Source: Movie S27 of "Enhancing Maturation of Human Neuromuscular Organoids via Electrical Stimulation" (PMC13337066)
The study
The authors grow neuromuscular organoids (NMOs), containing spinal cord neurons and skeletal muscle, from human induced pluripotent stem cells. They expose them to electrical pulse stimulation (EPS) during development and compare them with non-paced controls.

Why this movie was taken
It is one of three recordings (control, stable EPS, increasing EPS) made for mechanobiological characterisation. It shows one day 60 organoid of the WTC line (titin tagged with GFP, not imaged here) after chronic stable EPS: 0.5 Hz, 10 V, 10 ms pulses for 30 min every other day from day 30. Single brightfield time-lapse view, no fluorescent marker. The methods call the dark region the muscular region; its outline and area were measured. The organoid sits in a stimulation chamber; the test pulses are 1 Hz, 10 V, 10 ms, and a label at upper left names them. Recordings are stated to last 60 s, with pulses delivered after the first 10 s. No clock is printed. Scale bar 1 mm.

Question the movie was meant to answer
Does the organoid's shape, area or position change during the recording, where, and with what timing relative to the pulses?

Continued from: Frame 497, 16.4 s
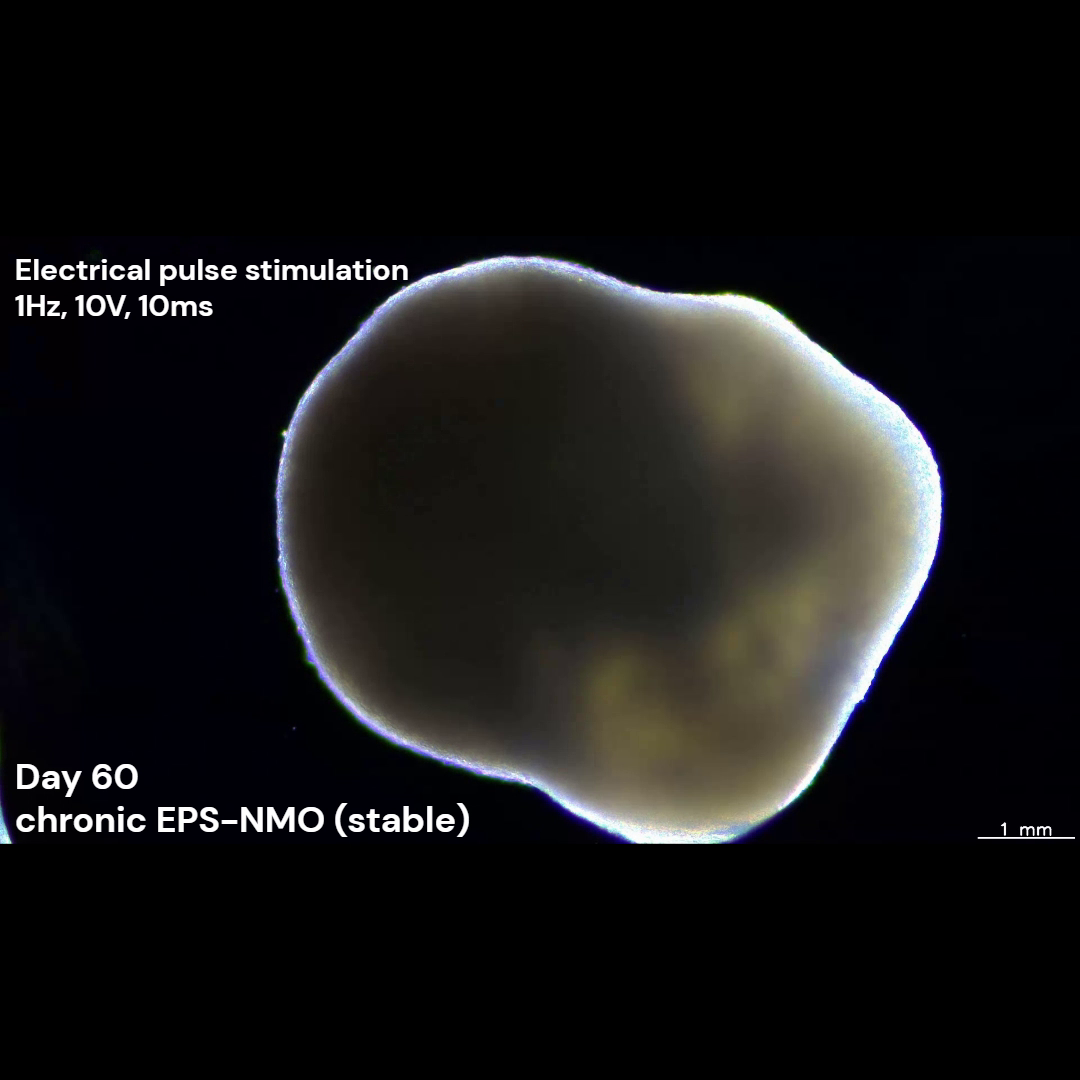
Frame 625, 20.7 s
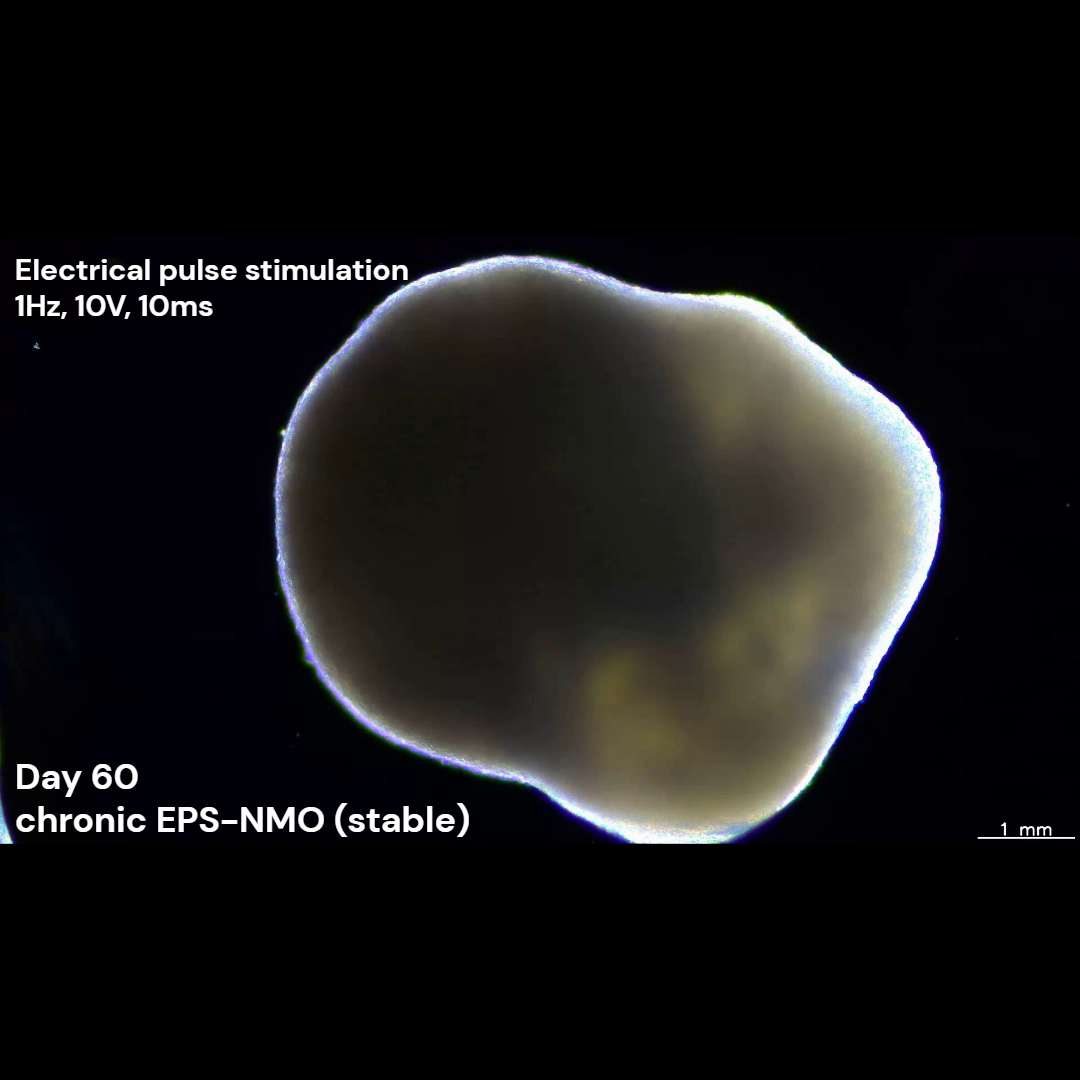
The organoid responds to every pulse through this stretch, with five sways starting near 16.4, 17.4, 18.2, 19.1 and 20.0 s. Each carries the free muscular margin outward by about 30 to 35 µm and the paler side the same way by about 7 to 15 µm, so the body widens by roughly 20 µm and then recoils. Other three-dimensional human muscle tissues also twitch in step with 1 Hz stimulation and fuse into tetanus only at higher rates (PMC6516829), which fits the separate responses here.

Relaxation does not restore the unstimulated shape. Between pulses the margin stays about 35 to 40 µm outside its original place and the body stays about 20 µm wider. The muscle may still be holding some tension when the next pulse arrives, or the first pulse may have reseated the body.

A loose particle drifts toward the organoid by about 100 µm in a second but hesitates at each sway, so it follows both a steady flow and the beat.

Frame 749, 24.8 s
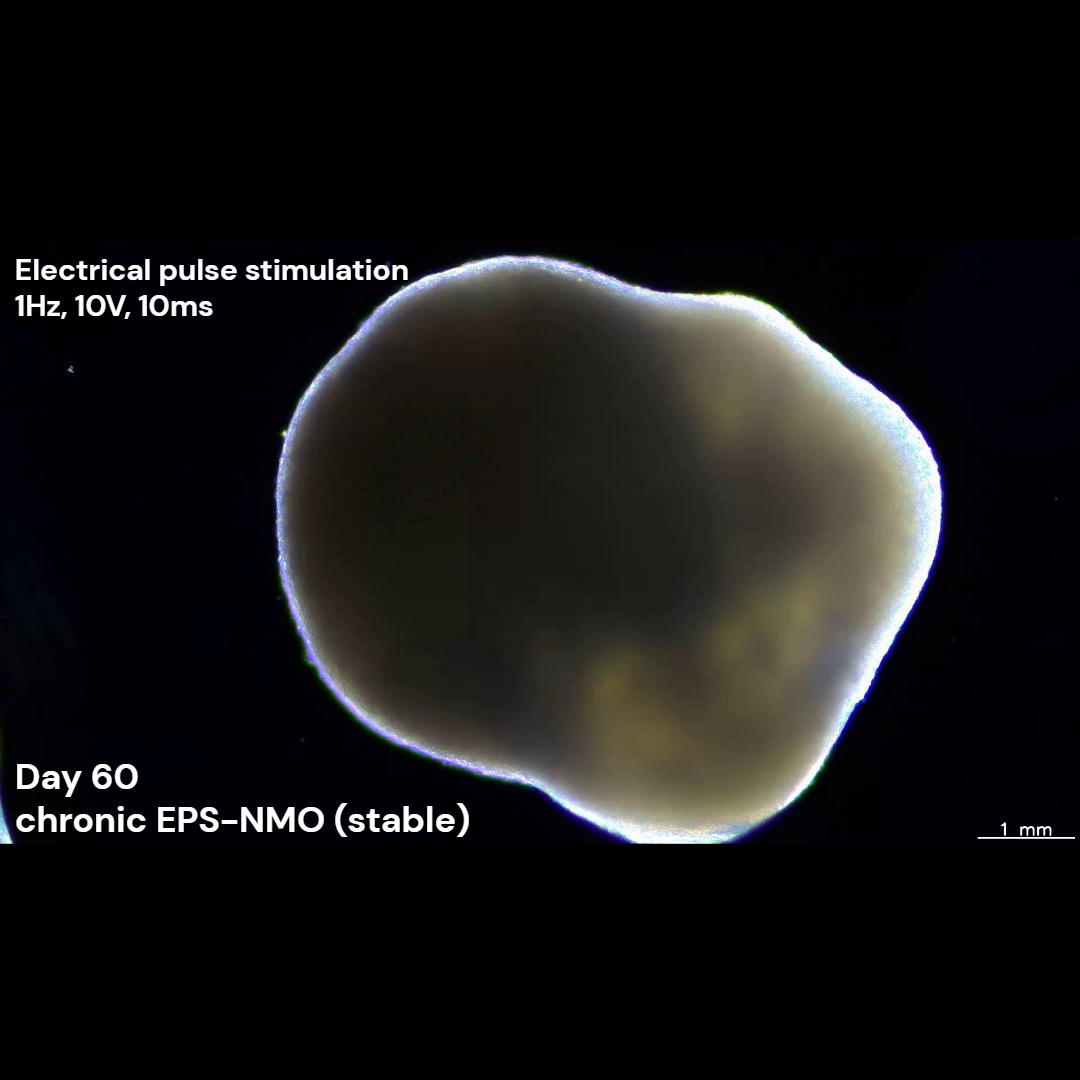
The organoid gives four more regular sways, starting near 20.9, 21.9, 22.9 and 23.8 s. Each time its free muscular margin slips outward by about 30 µm, reaches its limit within 0.1 to 0.3 s, and is half recovered some 0.5 to 0.7 s after onset. This consistency from beat to beat is what a reproducible, pulse-triggered twitch would give.

The paler side moves the same way by about 10 to 15 µm, so the body is carried and slightly widened toward its muscular side. Direct shortening need not pull this margin inward, because tissue squeezed along another axis bulges here.

A particle drifting toward the organoid pauses or steps back with each slip. The moving organoid probably stirs the medium around it, although a pulse-linked push by the fluid would look similar from this alone. By 24.8 s the margin has returned to the same between-pulse position, with no further build-up.

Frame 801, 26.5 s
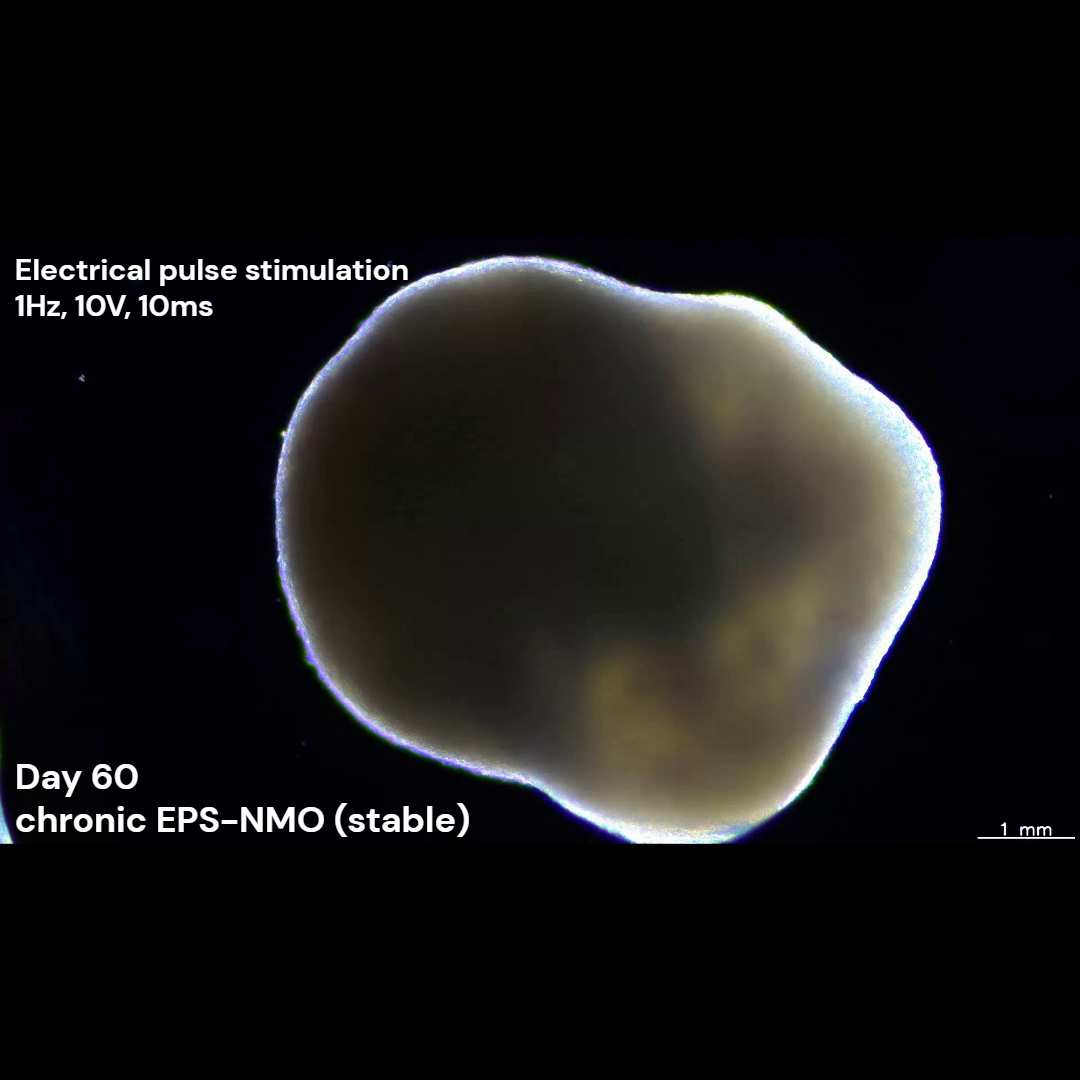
The organoid makes two more sways, starting near 24.8 and 25.7 s, one for each pulse. The free muscular margin slips outward by about 30 µm and eases back before the next, ending within about 10 µm of its 24.8 s position.

The fast-out, slow-back course fits brief fibre activation followed by relaxation. The movement is not the same all round: the muscular flank moves outward two to four times as far as the paler side follows, so the body widens by more than 20 µm at each peak. A rigid body carried by the fluid or tilted by the chamber would not stretch in this way, although a tilt out of the plane could mimic part of it.

Pulse-linked shape change therefore makes muscle the more likely source, without identifying which fibres act or whether motor axons take part.

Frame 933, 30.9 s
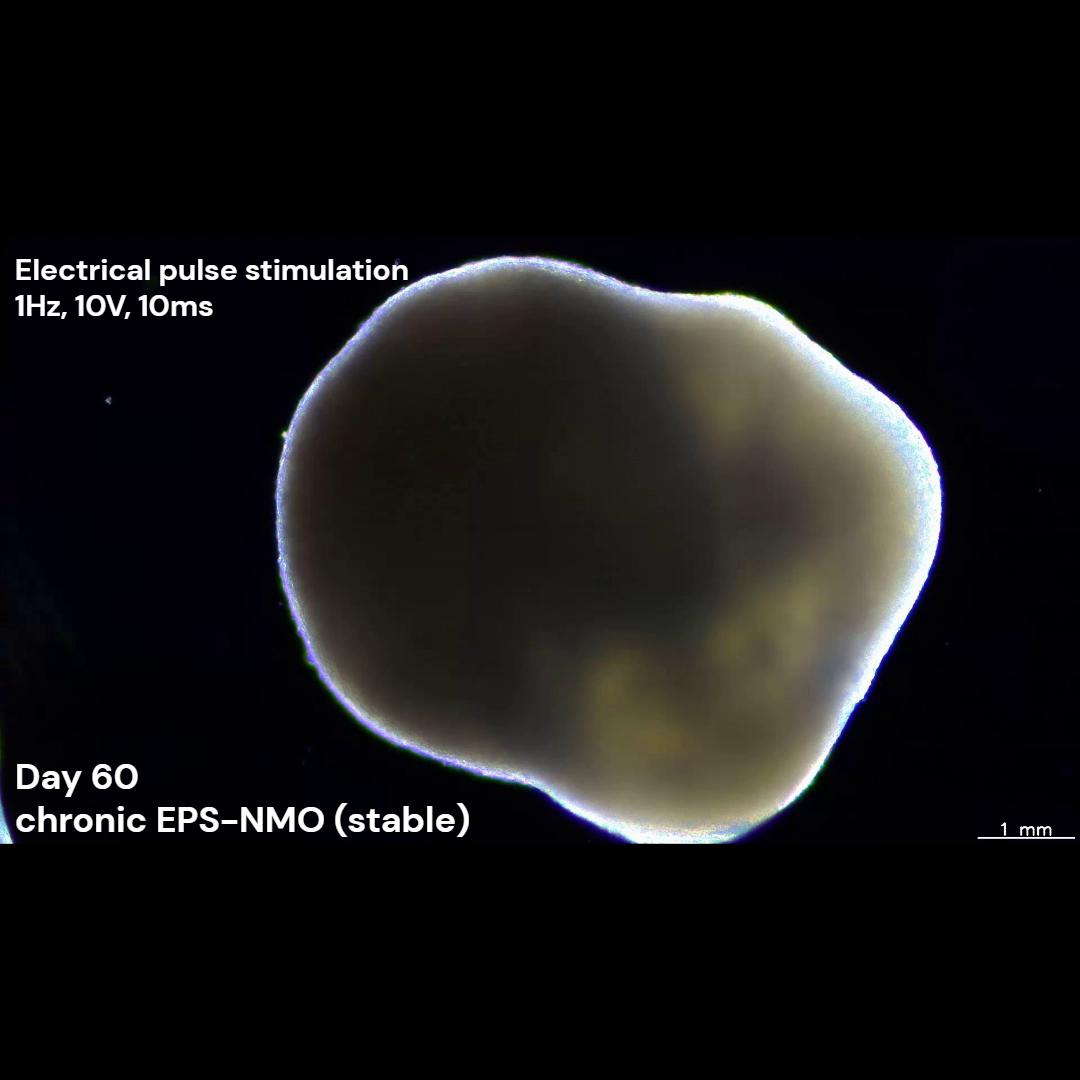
The organoid keeps answering each pulse, with four sways starting near 26.8, 27.8, 28.9 and 29.8 s. The free muscular margin moves outward by about 25 to 35 µm each time and recoils, while the paler side follows by about 10 µm. After some 20 pulses the responses remain separate twitch-like events and the margin returns to the same place between them.

That place is still about 35 to 40 µm outside the unstimulated position, and the body remains about 20 µm wider, so the early offset persists without growing. It could be residual muscle tension or a lasting shift in how the body rests on its support.

A loose particle has drifted about 350 µm toward the organoid since 26.5 s, and at each pulse it steps or lags outward with the margin by roughly two-thirds as much. The steady drift and the beat-linked movement are therefore separate components.

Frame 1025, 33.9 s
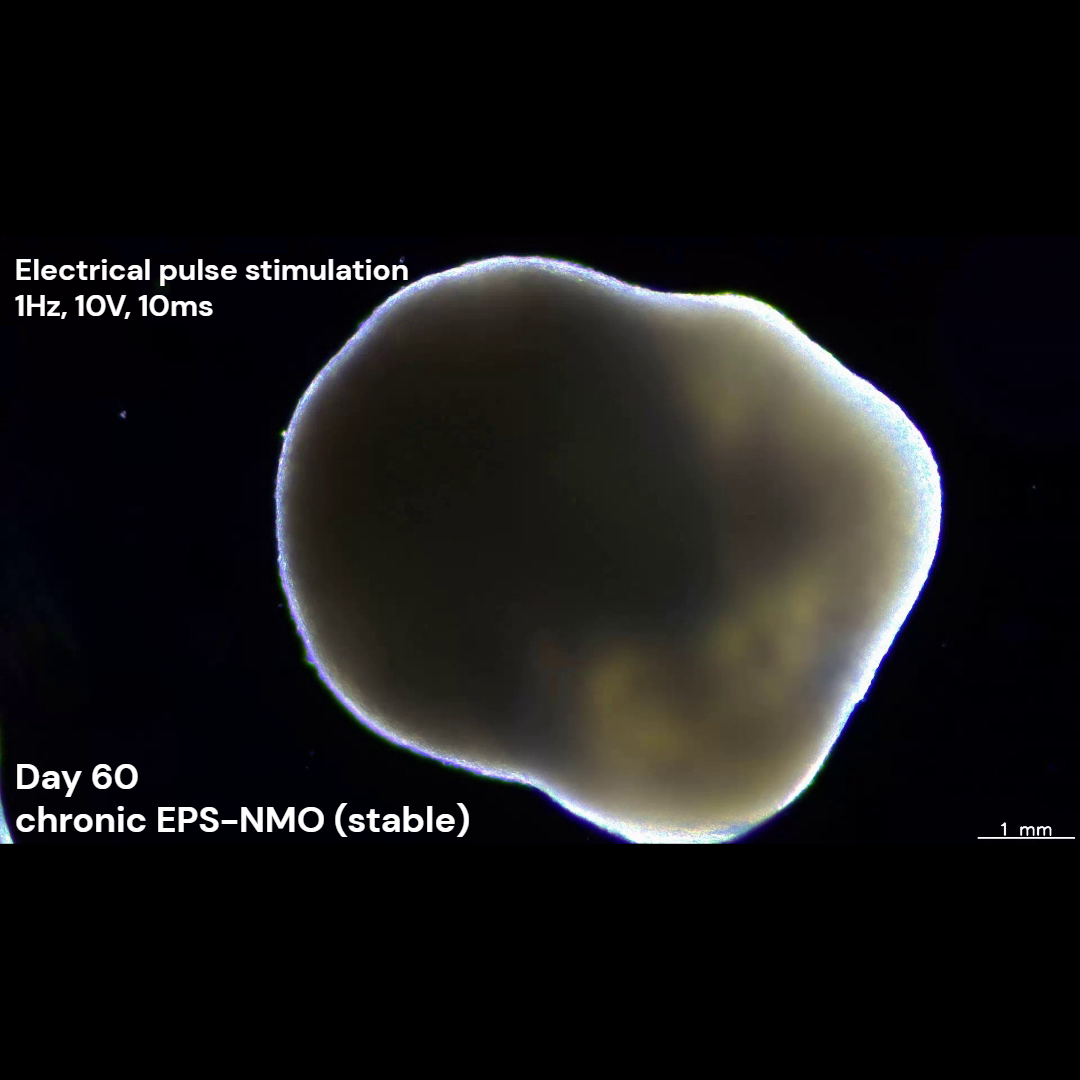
The organoid makes three more sways, starting just after 30.9 and near 31.9 and 32.9 s. They differ a little, about 30, 20 and 25 µm at the free muscular margin, but all keep the fast outward slip and slower return. Small differences in how many fibres fire, or in how much recoil has finished when the next pulse arrives, could probably cause this; the sampling also blurs each peak.

The margin returns to the same between-pulse place by 33.9 s, so force is not visibly accumulating from pulse to pulse. The paler lobes and indentations keep their general form, with only the slight widening at each peak.

The loose particle again stalls during each outward phase and then catches up, within its drift of about 200 µm since 30.9 s. It moves less than the margin does, as expected if the organoid is dragging the medium with it.

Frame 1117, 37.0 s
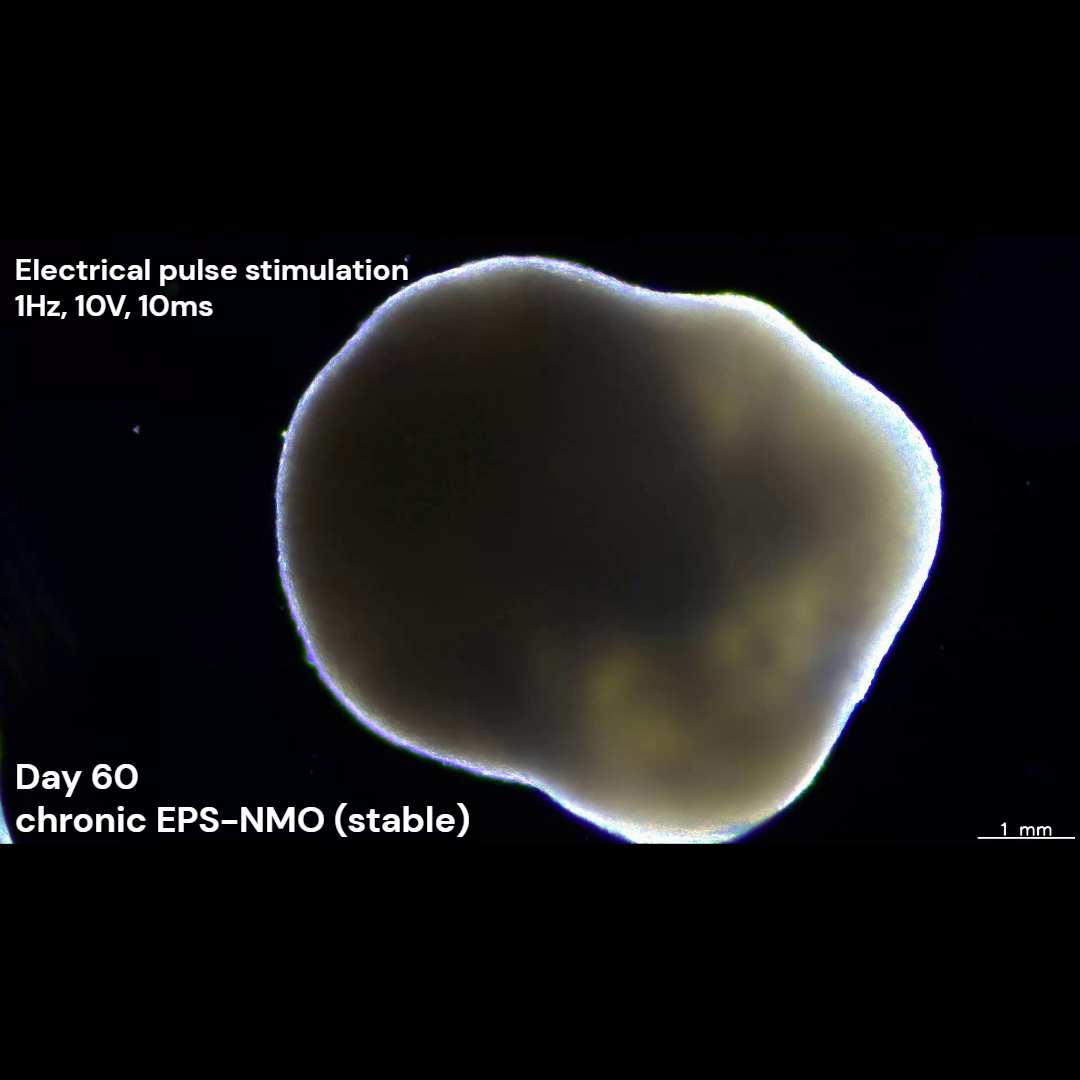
The organoid responds to three more pulses, with sways starting near 33.9, 35.0 and 35.9 s. The free muscular margin moves outward by about 25 to 35 µm each time, the paler side follows by 10 to 15 µm, and both ease back, ending at 37.0 s where they began.

The body at the edge of the view, probably a second organoid, is displaced toward this one each time this one moves toward it. Two tissues moving in opposite directions on the same beat cannot be explained by a shift of stage or camera, or by one uniform jolt of the medium. Each tissue probably twitches in its own way, though a converging flow set up by the pulses remains possible.

After 26 pulses the early offset has neither grown nor disappeared.

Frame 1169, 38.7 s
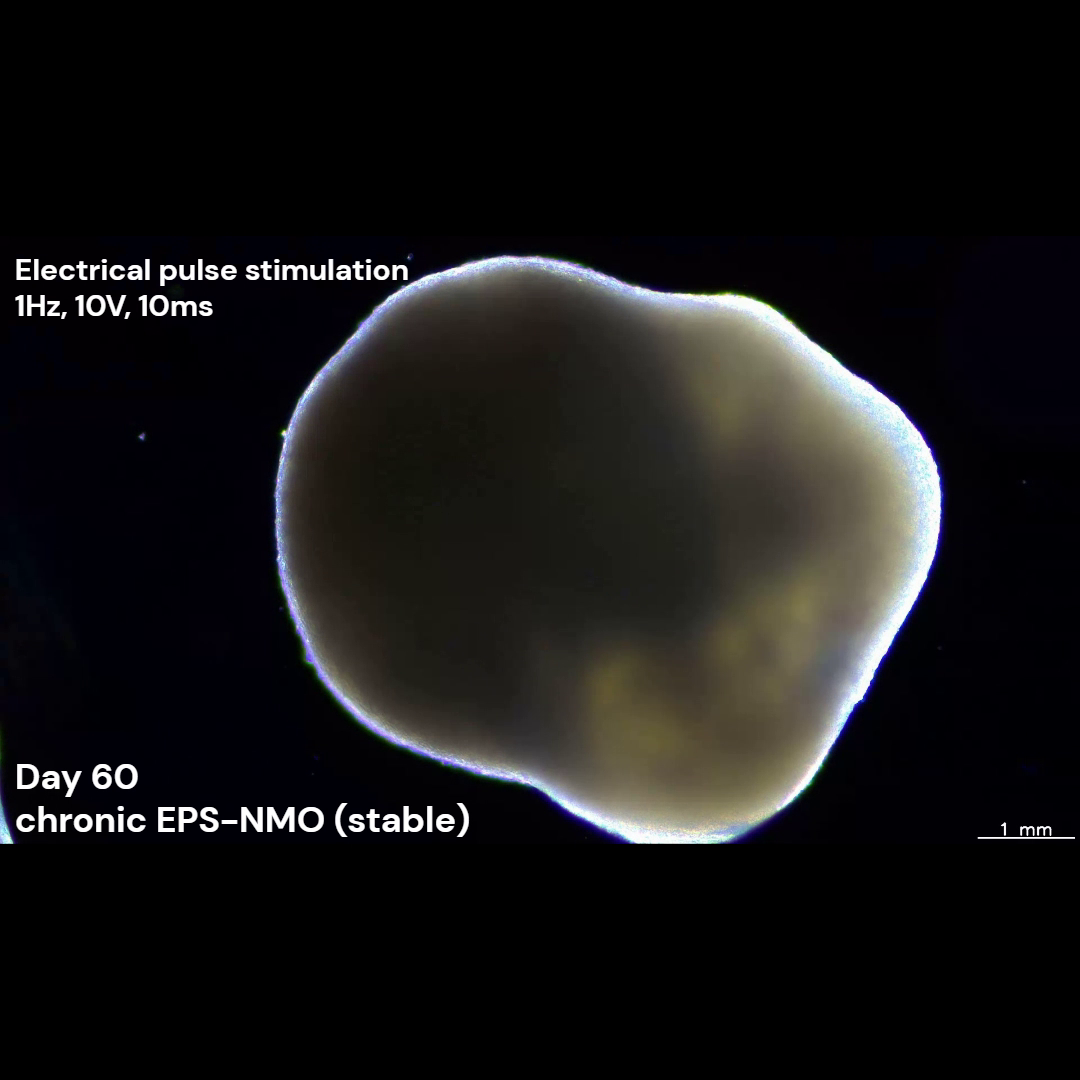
The organoid makes two more sways, starting near 37.0 and 38.0 s, and recovers from each. Its free muscular margin moves outward by about 25 to 30 µm while the paler side follows by 7 to 12 µm, so the body again widens by about 20 µm at the peak. The between-pulse position stays the same, so any twitch force is not adding up from one pulse to the next.

Loose particles on opposite sides of the organoid both drift toward it, so the medium is circulating rather than sliding as one sheet. That argues against stage or camera movement as the cause of the slow drift. The muscular-side particle slows or steps back with every outward phase, and one beyond the paler side also sways on the beat, but less. This fits fluid stirred by a moving organoid.

